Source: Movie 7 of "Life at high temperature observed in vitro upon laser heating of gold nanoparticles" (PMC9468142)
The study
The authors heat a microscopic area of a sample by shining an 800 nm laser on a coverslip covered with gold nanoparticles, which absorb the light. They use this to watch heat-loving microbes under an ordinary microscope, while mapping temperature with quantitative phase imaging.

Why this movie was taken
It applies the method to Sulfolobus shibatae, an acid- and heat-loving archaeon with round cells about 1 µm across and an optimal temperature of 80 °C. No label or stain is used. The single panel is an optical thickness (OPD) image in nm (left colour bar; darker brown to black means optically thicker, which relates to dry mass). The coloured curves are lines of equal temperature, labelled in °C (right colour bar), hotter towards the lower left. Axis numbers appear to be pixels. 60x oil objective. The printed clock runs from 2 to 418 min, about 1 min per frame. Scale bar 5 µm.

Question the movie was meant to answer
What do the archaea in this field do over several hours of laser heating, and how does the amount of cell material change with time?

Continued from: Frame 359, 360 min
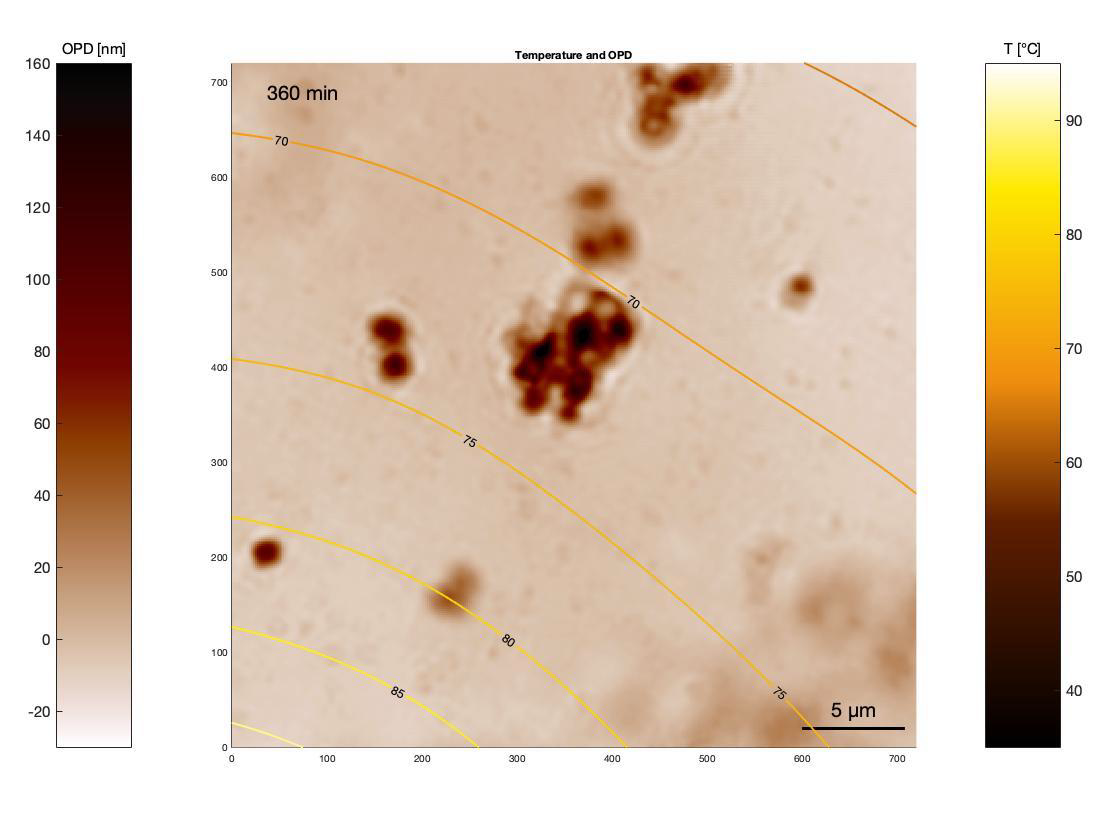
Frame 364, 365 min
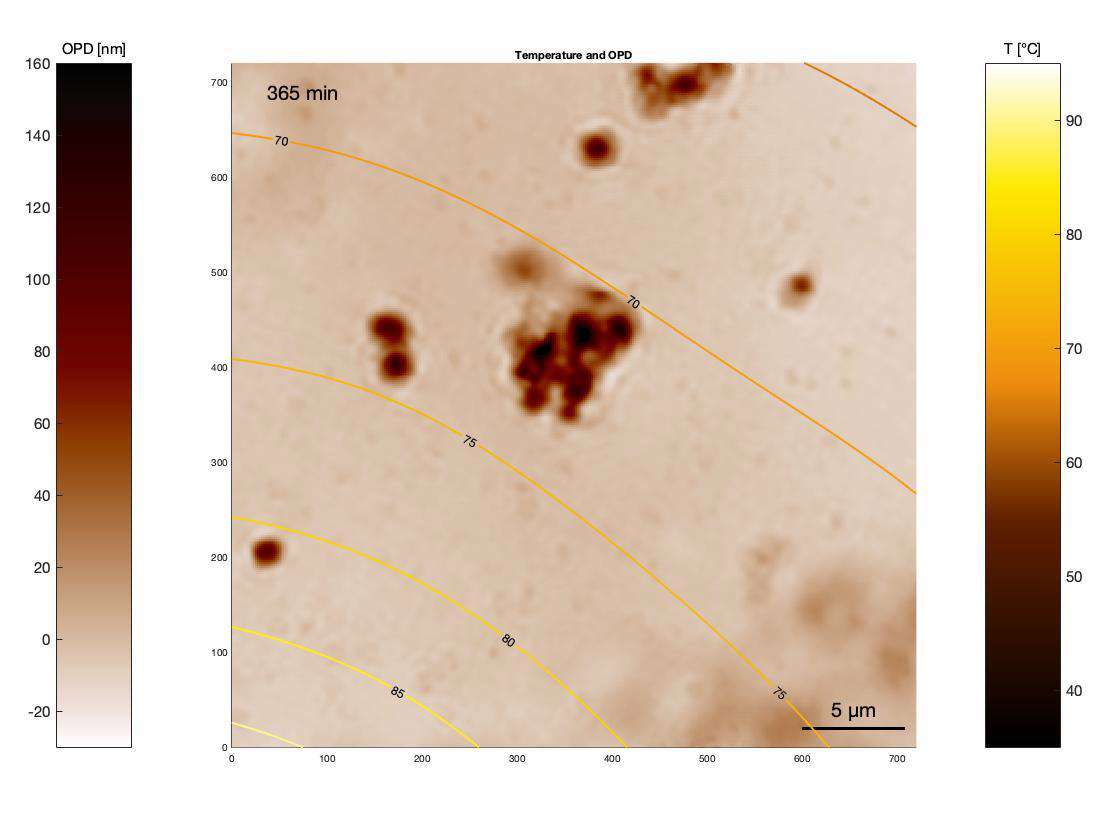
Sulfolobus cells exchange between glass and liquid within single minutes, on top of a slower gain that continues in most attached groups. The blurred bodies near 69 and 80 °C both vanish by 361 min, and another appears only at that minute near 77 °C, so these were suspended cells or clumps passing over the glass, as suspected.

Between 362 and 363 min the outer group loses its pale-centred lower lobe just as a single sharp, compact cell appears about 3 µm away, at roughly 68 °C. The group loses nearly as much summed optical thickness as the newcomer brings, so the same cell probably let go and reattached, its pale centre having reflected a position off the focal plane. A separate landing is not excluded. The newcomer stays fixed to 365 min and its total already creeps upward.

The pair near 74 °C gains about 5% in these four minutes without changing layout, which fits growth. The main cluster's core and the cell at 81-82 °C hold firm with no gain. Only the cluster's cooler rim shifts from minute to minute, consistent with loosely tethered cells, and a blurred body hovers beside it at 365 min without evidence yet of joining.

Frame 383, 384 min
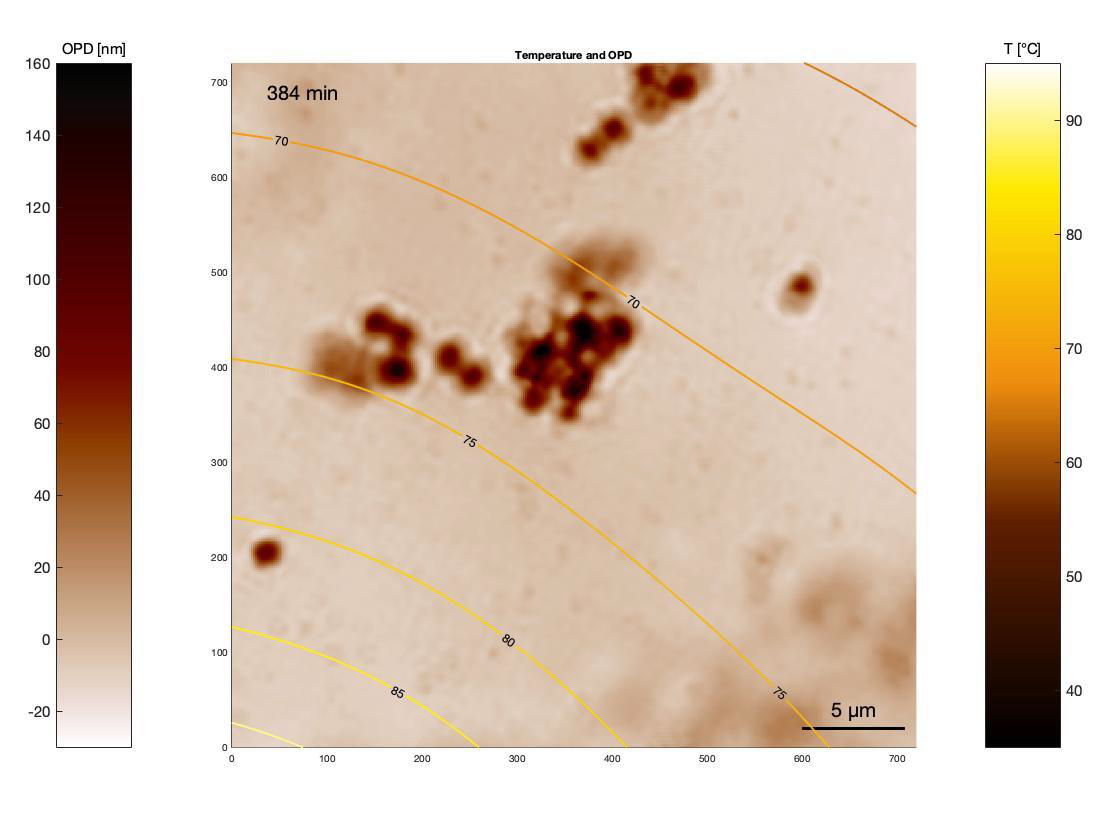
Two Sulfolobus bodies each split into two smaller lobes within a single minute while keeping their total material, the best division candidates so far. The single cell near 68 °C is still round at 368 min; at 369 min two thinner lobes lie there about 1.5 µm apart, one close to the original spot, and they hold that arrangement to 384 min. In the pair near 74 °C, the upper lobe has been growing and elongating, and becomes two between 383 and 384 min. Neither split changes the summed optical thickness by more than a few per cent, so no cell landed; one body divided its mass. In Sulfolobus acidocaldarius division takes about 2 min and the daughters often spring apart (PMC8383144), which fits. Still, no furrow is caught, and a stacked pair toppling onto the glass would also conserve mass. A blurred clump beside the second pair at 384 min may have jostled it.

The attached groups keep gaining: the pair near 74 °C adds about a third between 365 and 385 min. Recruitment continues too, with a two-lobed body landing between that pair and the main cluster at 381 min, already joined, and staying. Blurred bodies hover by the cluster's cooler rim, but its core and the cell at 81-82 °C barely change.

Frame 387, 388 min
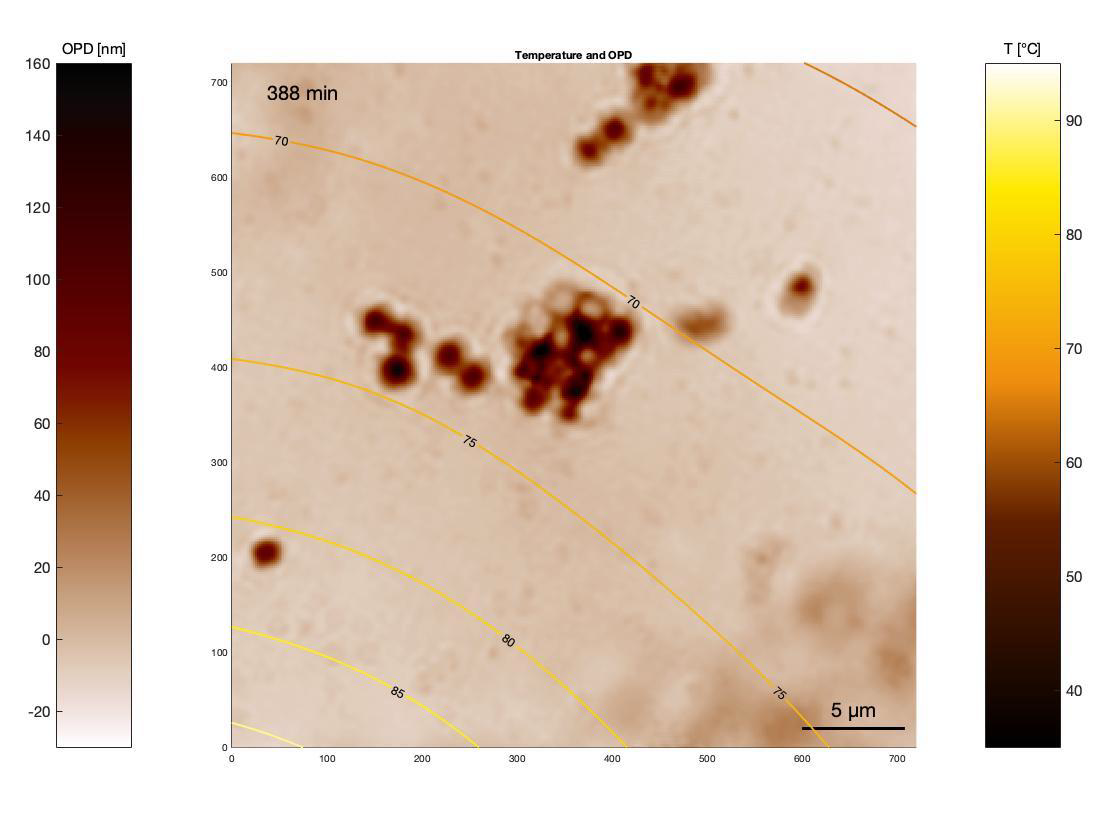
The attached Sulfolobus cells hold firm and keep adding material while suspended ones pass over them, so most close approaches end without visible recruitment. Both blurred bodies seen at 384 min have left the cells they overlapped by 385 min. Others then show for a minute at a time: near 77 °C at 385 min, at about 71 °C at 387 min and by the 70 °C line at 388 min. Whether these are the same clumps returning cannot be told at one frame per minute, nor can swimming be separated from drift.

Near 74 °C, the newly split upper lobe keeps its two parts after the neighbouring clump leaves, so the split was not just overlap with that clump. Division and toppling both still fit. The newest two-lobed body also stays, so it has probably attached.

Even over these few minutes growth is measurable in total optical thickness: the split pair gains about 5% and the two-lobed newcomer about 8% between 385 and 388 min, with no change of layout. The main cluster and the cell at 81-82 °C gain nothing. Only the cluster's cooler rim changes, its thin, pale-centred lobes shifting each minute; these are probably loosely held cells lying off the focal plane, though emptied cells could look similar.

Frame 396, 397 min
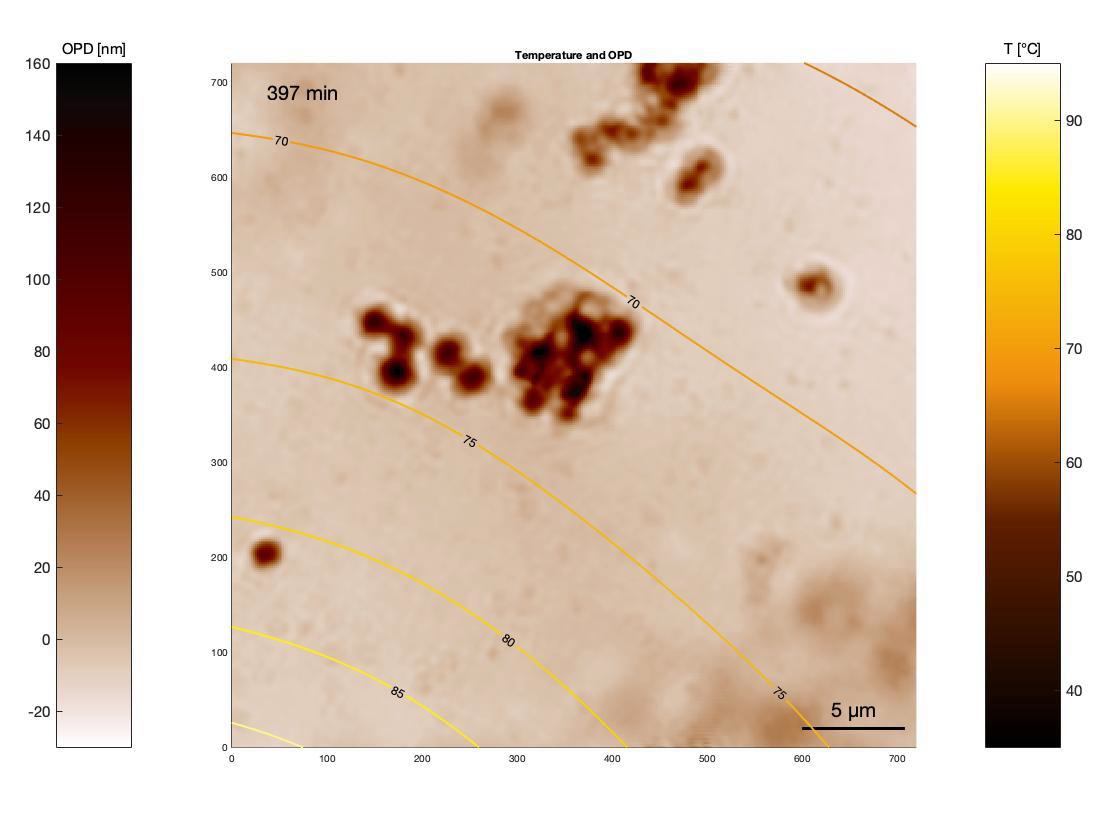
The outer Sulfolobus group now unfolds into a chain of smaller lobes, which weakens my reading of the split near 68 °C as a division. The two lobes present there since 369 min divide up again: at 392 min the inner one gives way to a string of thinner lobes, and between 396 and 397 min the outer one becomes two. Over those 22-27 min the pair gained only about 40% in summed optical thickness, not the doubling that another round of division would normally need, so daughters would be ever smaller. The group's total hardly changes as it unfolds at 392 min, so stacked cells toppling and spreading on the glass explain this better than exchange with the liquid, though one division cannot be excluded.

At about 67 °C, a paler lobe swings round its sharp partner at 392 min, as if pivoting on one anchored cell. A two-lobed body appears in focus beside the outer group only at 397 min, already joined, so its attachment is unproven. Blurred bodies near 75 and 69 °C show that suspended cells still pass. The groups near 74 °C keep thickening, while the main cluster's core and the hottest cell hold.

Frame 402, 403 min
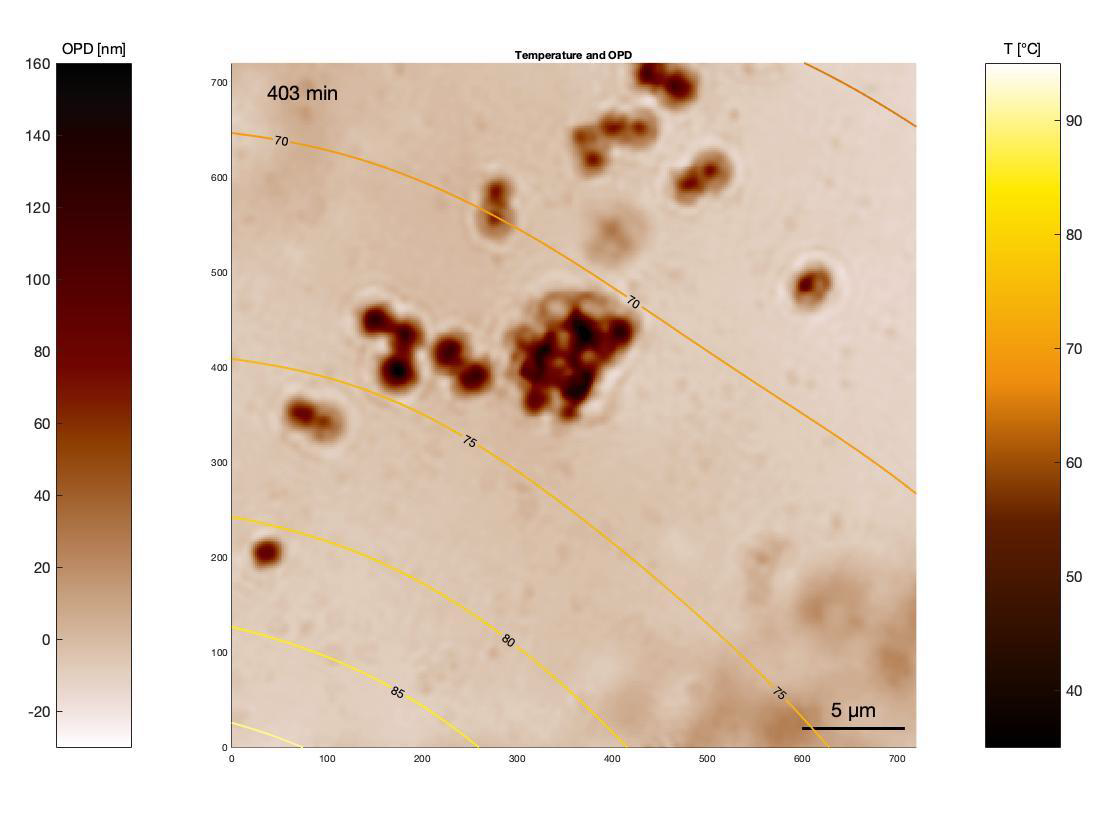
The outer Sulfolobus group loses cells just as others land, so adhesion and release still dominate this interval. Between 397 and 398 min the thin lobes linking its chain to the thicker cells at the field edge disappear, while the other lobes stay put. The linkers were probably loosely held cells rather than new daughters, which further weakens the division reading there.

A two-lobed body appears on the 70 °C line by 398 min and remains to 403 min, so it has probably attached. It may be the blurred body last seen at 397 min about 5 µm away, or even the lost linkers. A second blurred body beside it at 399 min is gone a minute later. The pair beside the outer group also stays, so it too has attached; its outer lobe swings by 401 min, as if one cell anchors the other.

Another two-lobed body, at about 76-77 °C, arrives only at 403 min, so its attachment is unproven. The main core and hottest cell hold; the cooler rim still shifts.

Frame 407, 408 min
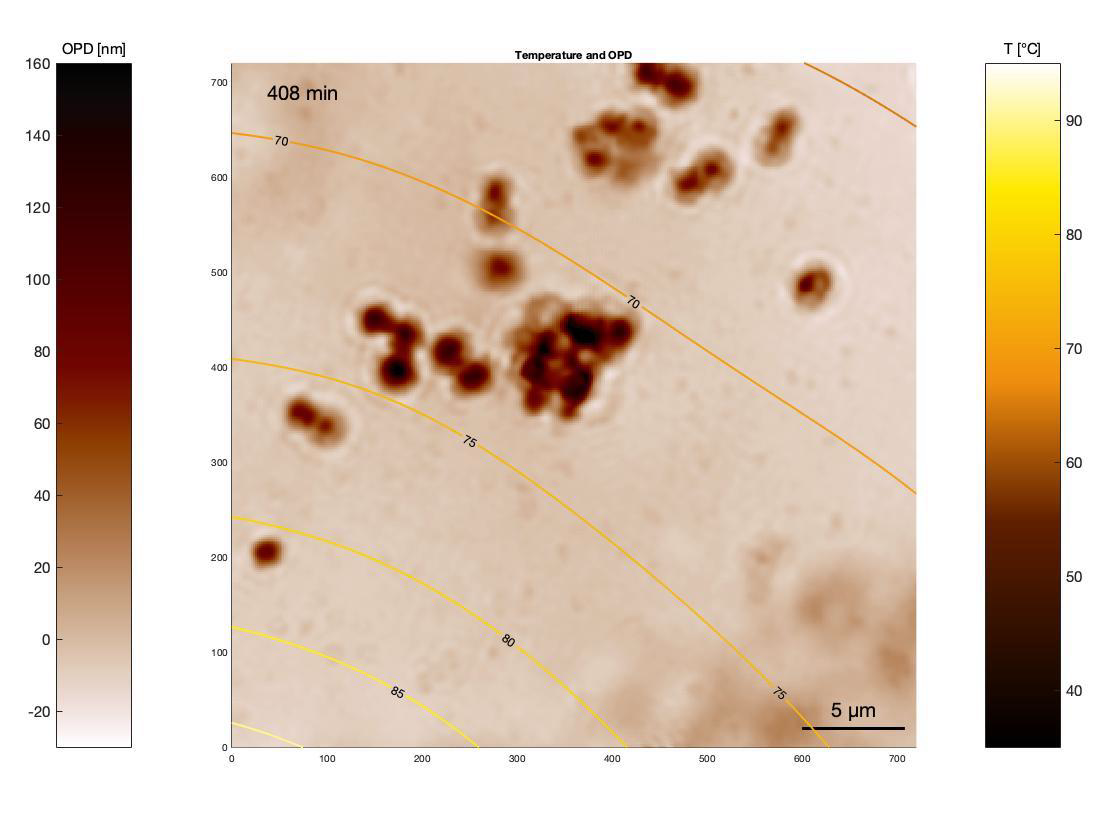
Suspended Sulfolobus cells keep settling from the liquid, and again only some arrivals hold. The two-lobed body at about 76-77 °C stays from 403 to 408 min, so it has probably attached. Another elongated, roughly 2 µm body appears at about 66-67 °C by 404 min and also remains. It looks more clearly two-lobed by 408 min, but a slight tilt would do this as well as division. Since so many arrivals are already joined, cells are probably paired or clumped while suspended, perhaps linked by pili or caught mid-division.

Contact does not guarantee capture: a body touching the main cluster's hotter side at 404 min is gone a minute later, as is a blurred one near 66-67 °C. At 408 min, new bodies lie between the cluster and the pair on the 70 °C line, and against the outer group; both could still leave.

The cluster's core and the hottest cell hold, while the thin cooler rim redistributes at 408 min, again fitting loosely tethered cells.

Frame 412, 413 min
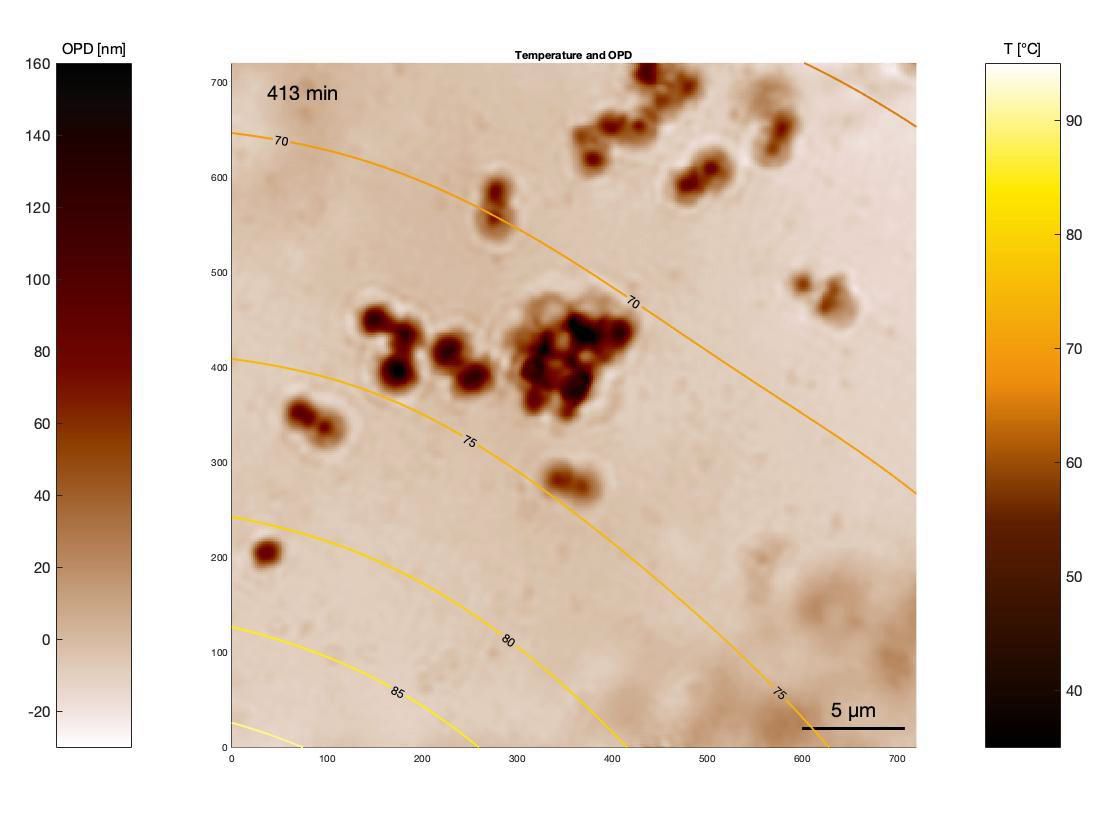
Compact Sulfolobus groups open out on the glass, a rearrangement that imitates division but releases growth already made. Near 67 °C, the compact body whose paler lobe pivoted earlier stays intact to 411 min, but by 412 min it has become a small lobe and a looser set of thinner ones about 1.5 µm away. Its summed optical thickness is nearly unchanged across the step, so nothing landed and nothing left. One division would give two daughters, not several lobes within a minute, so stacked cells probably toppled. Yet the body had tripled its material since about 350 min with no landing seen, so the cells it unpacked were probably produced in place.

The thick cells at the field edge likewise give way to a thinner chain toward the outer group by 410 min, so newly countable lobes need not be newborn cells.

Both arrivals flagged at 408 min are gone by 409 min, so neither attached firmly. A blurred body beside the main cluster at 412 min is also brief; it may be the two-lobed body about 8 µm away near the 75 °C line at 413 min, though another arrival fits equally. The cluster's core and hottest cell hold.

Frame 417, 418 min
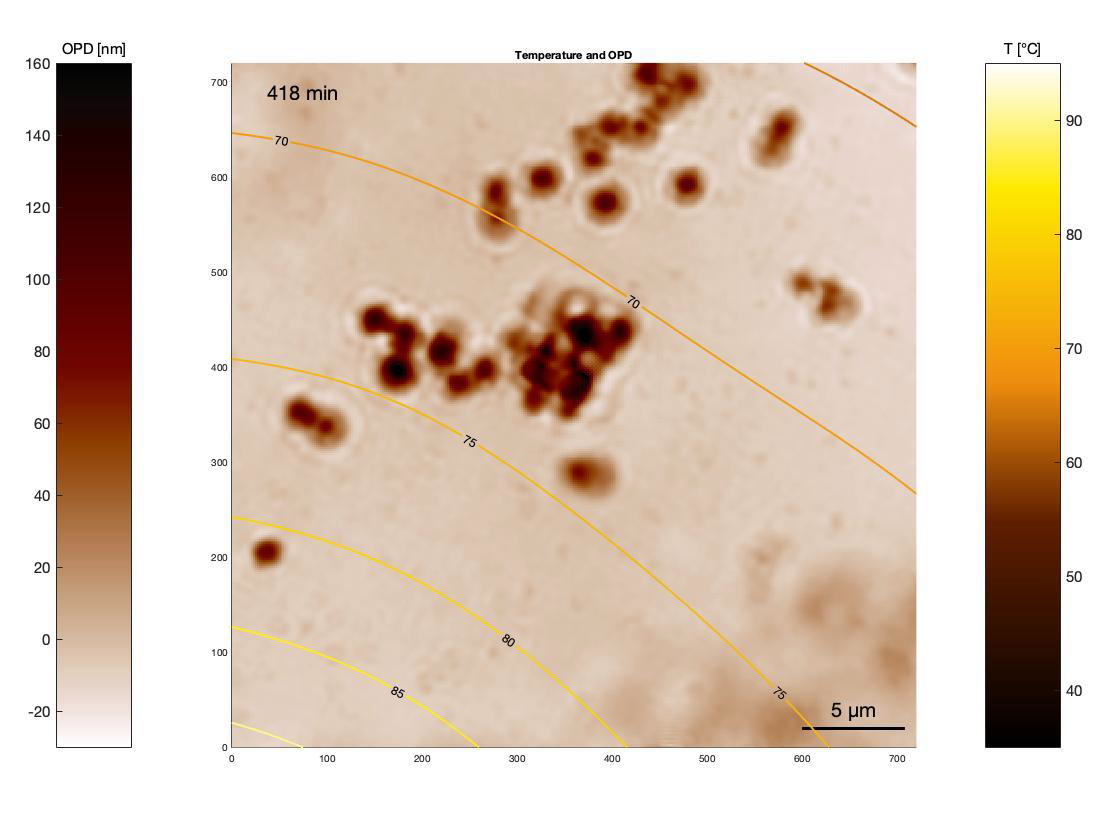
Near 74 °C, one Sulfolobus lobe becomes two thinner lobes about 1.5 µm apart, the clearest division candidate yet. It has been growing since it landed; it is oval at 414 min, stretched at 415 and double from 416 to 418. Summed optical thickness is conserved to within about 10%, and the timing matches the roughly 2 min division of Sulfolobus acidocaldarius (PMC8383144), but no furrow is resolved and a toppling stack still fits.

Elsewhere adhesion dominates. The two-lobed body near the 75 °C line reorients every minute yet moves only about 1 µm each time. A free body this small should diffuse many micrometres per minute, so it is probably tethered, perhaps by pili. A single cell lands near 69 °C by 414 min and stays. At 418 min the pair beside the outer group has lost its outer cell, while a round cell appears 5-6 µm away. The two pieces sum to what the pair held at 417 min, so it is probably the same cell reattached, and its anchored partner stays put.

The main core holds. Over the whole movie attached material rises first by probable growth of one cluster, which then levels off, and later by both landing and the growth of what has landed.

